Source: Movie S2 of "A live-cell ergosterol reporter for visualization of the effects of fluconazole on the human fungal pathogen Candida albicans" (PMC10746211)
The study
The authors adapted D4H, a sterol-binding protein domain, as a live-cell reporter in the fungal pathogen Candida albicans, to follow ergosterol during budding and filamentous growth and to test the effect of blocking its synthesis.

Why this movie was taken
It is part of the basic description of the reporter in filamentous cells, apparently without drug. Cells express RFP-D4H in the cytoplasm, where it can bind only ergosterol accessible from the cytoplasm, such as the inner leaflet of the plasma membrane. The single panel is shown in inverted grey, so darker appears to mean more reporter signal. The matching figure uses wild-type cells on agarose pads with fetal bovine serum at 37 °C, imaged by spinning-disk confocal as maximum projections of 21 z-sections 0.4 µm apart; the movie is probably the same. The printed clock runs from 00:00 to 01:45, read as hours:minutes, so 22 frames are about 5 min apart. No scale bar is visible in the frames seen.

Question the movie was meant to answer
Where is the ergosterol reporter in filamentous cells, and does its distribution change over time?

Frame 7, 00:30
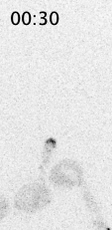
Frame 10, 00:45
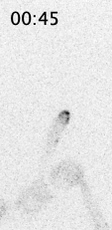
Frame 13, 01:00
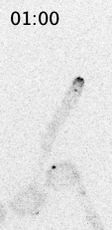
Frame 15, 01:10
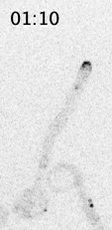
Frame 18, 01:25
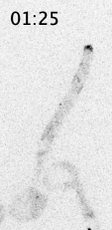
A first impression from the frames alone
A slow cortical ergosterol spot seems to leave, reverse and return to the place where the second filament later emerges. Seen: a weak RFP-D4H spot sits at one place on the mother's edge from 00:20 to about 00:40. From 01:00 to 01:20 a spot lies displaced along the same edge and creeps back in similar small steps, by eye roughly 10-15 degrees per five minutes, until it is near the original place. Faint candidates at 00:50 and 00:55 lie between the first position and the displaced one, so this may be one spot making an outward and return excursion. At 01:25 and 01:30 the spots look internal. At 01:35 a very intense spot occupies nearly the original edge position, and the second filament emerges there. Established: polarity patches in other yeasts can wander along the cortex before they stabilise. Inference: the spot could be a weak, exploring polarity site, or a compartment tethered to one, that is kept subordinate while the first tip grows. Its slow, steady creep is unlike the fast jumps of the bright patches in the older cell. It could therefore predict the second germination site more than an hour ahead. Identity across frames is not proven.

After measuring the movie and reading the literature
A sterol spot creeps before a filament sprouts
In one Candida cell (1 of 1 that could be followed to a second filament), a faint sterol-reporter spot crept back along the cell edge for 20 minutes to near where the filament sprouted 15 minutes later, but whether it was one object, or marked the site in advance, is untested.

A Candida cell that has made one filament later makes another. Does a faint sterol-reporter spot on its edge mark the second site long beforehand? The tests that claim needs (one object followed at short intervals, a polarity marker, many mothers) cannot be run here. Only 1 cell could be followed to a second filament, and the one test of ordering over the whole period failed without hand-picking: shuffle p=0.21 automatically, 0.018 only with frame 10 placed by eye.

What is seen is narrower. With the mother registered, the spot is the strongest maximum on the projected edge in 12 of 13 frames from 00:20 to 01:20. It sits at 1-13 degrees until 00:40, is undetected at 00:45, appears weakly at 16 and 33 degrees, reaches 57 degrees at 01:00, and returns through 35, 23 and 12 to -6 degrees at 01:20. Rotation is within 3 degrees and a field jump was corrected. The return leg, five frames and roughly 2 µm, is well above background. The outward leg rests on two weak frames. The older mother in the same movie shows no such track (p=0.40).

The second filament's spot appears at -5 degrees at 01:35, so the last edge position matches it. The trail breaks between them: at 01:25 the strong spot is inside the outline; at 01:30 there are two, one already near the site. A punctum stays inside the mother after emergence.

Prediction by more than an hour is not established. The early spot lies 6-18 degrees from the later site, a match expected by chance 11-15% of the time, and it was 38-62 degrees away 30-40 min before emergence. The older mother's bright rim spots at 00:55-01:00 are not followed by a filament there. In Movie S1 the evidence is mixed: one rim signal precedes a bud near the same pole, which is also an old tip, while a bright internal spot does not become a bud. Movie S4 offers no usable test.

The paper describes cortical puncta partly overlapping endocytic sites, and sterol at nascent sites before protrusion. Fig 1B shows this cell to 0:50 with the spot unremarked. Wandering Cdc42 patches are described in mating budding yeast. What is left as new is one slow creep in one cell.

Verdict: an ordinary cortical punctum, perhaps more than one, is the likelier reading; a wandering polarity site is possible but untested.

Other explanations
1. Weak wandering polarity site, or a compartment tethered to one (about 20%). FOR: slow creep, rising brightness, end point at the new site; in S1 a distal rim signal in one daughter at frames 13-15 is followed by a bud at about that pole at 18-19 (by eye), though this is also the old bud tip. AGAINST: 38-62 degrees from the site at 00:55-01:05; lost at frames 10 and 18; no marker; a random site would lie as close as the early spot 11-15% of the time.
2. Two or more separate spots, stationary in frames 5-9 and moving in 11 or 13-17 (about 50%; a question of identity, overlapping the leading account and rival 1). FOR: gap at frame 10, automatic order test p=0.21. AGAINST: intermediate angles at frames 11-12.
3. Fixed landmark, such as a scar, that puncta visit (about 10%). FOR: repeated occupancy of -6 to +16 degrees. AGAINST: does not explain 57 degrees; no scar stain.
4. Noise, cell rotation or field drift (<5% for frames 13-17). AGAINST: signal and registration.

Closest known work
Nearest opened: PMC10746211 (source): same reporter, same movie, cortical puncta and pre-protrusion accumulation. Left as new: one slow 20-min creep of an edge spot that ends near a second filament's site.
PMC6070293 (passages opened): says that in mating budding yeast the Cdc42 patch wanders along the cortex, and in fission yeast patches vanish and reappear (~60 s) before stabilising. Same idea; different species, marker, context and time scale.
PMC9797089 (passages opened): same reporter strain; apical D4H, and multiple internal puncta in 1 +/- 2% of wild-type cells; no spot dynamics found in those passages.
PMC7265315 (passages opened): D4H in fission yeast; nothing like this in the passages returned.
PMC4728132, PMC8116050 (search abstracts only): competition between polarity sites.
PMC6530606 (opened by keyword, no match): not effectively read.
Searches were limited to open-literature titles and abstracts, and the last one was not run.

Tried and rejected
Automatic outlines merged the cells in frames 1 and 5 and distorted frame 11; ellipse fits and template registration replaced them and agree within about 5 degrees. Neck angle jumped between about -40 and -80 degrees and was not used as the rotation reference. Hand-placing frame 10 lowered the shuffle p from 0.21 to 0.018, so I no longer rest anything on 0.018. An earlier counterexample of mine, the persistent S1 daughter spot away from its bud, is weakened: at frames 16-19 that spot is inside the projected cell, not on its edge, and an S1 rim signal does precede a bud near the same pole. S4 at gain 2 was blown out and redone.

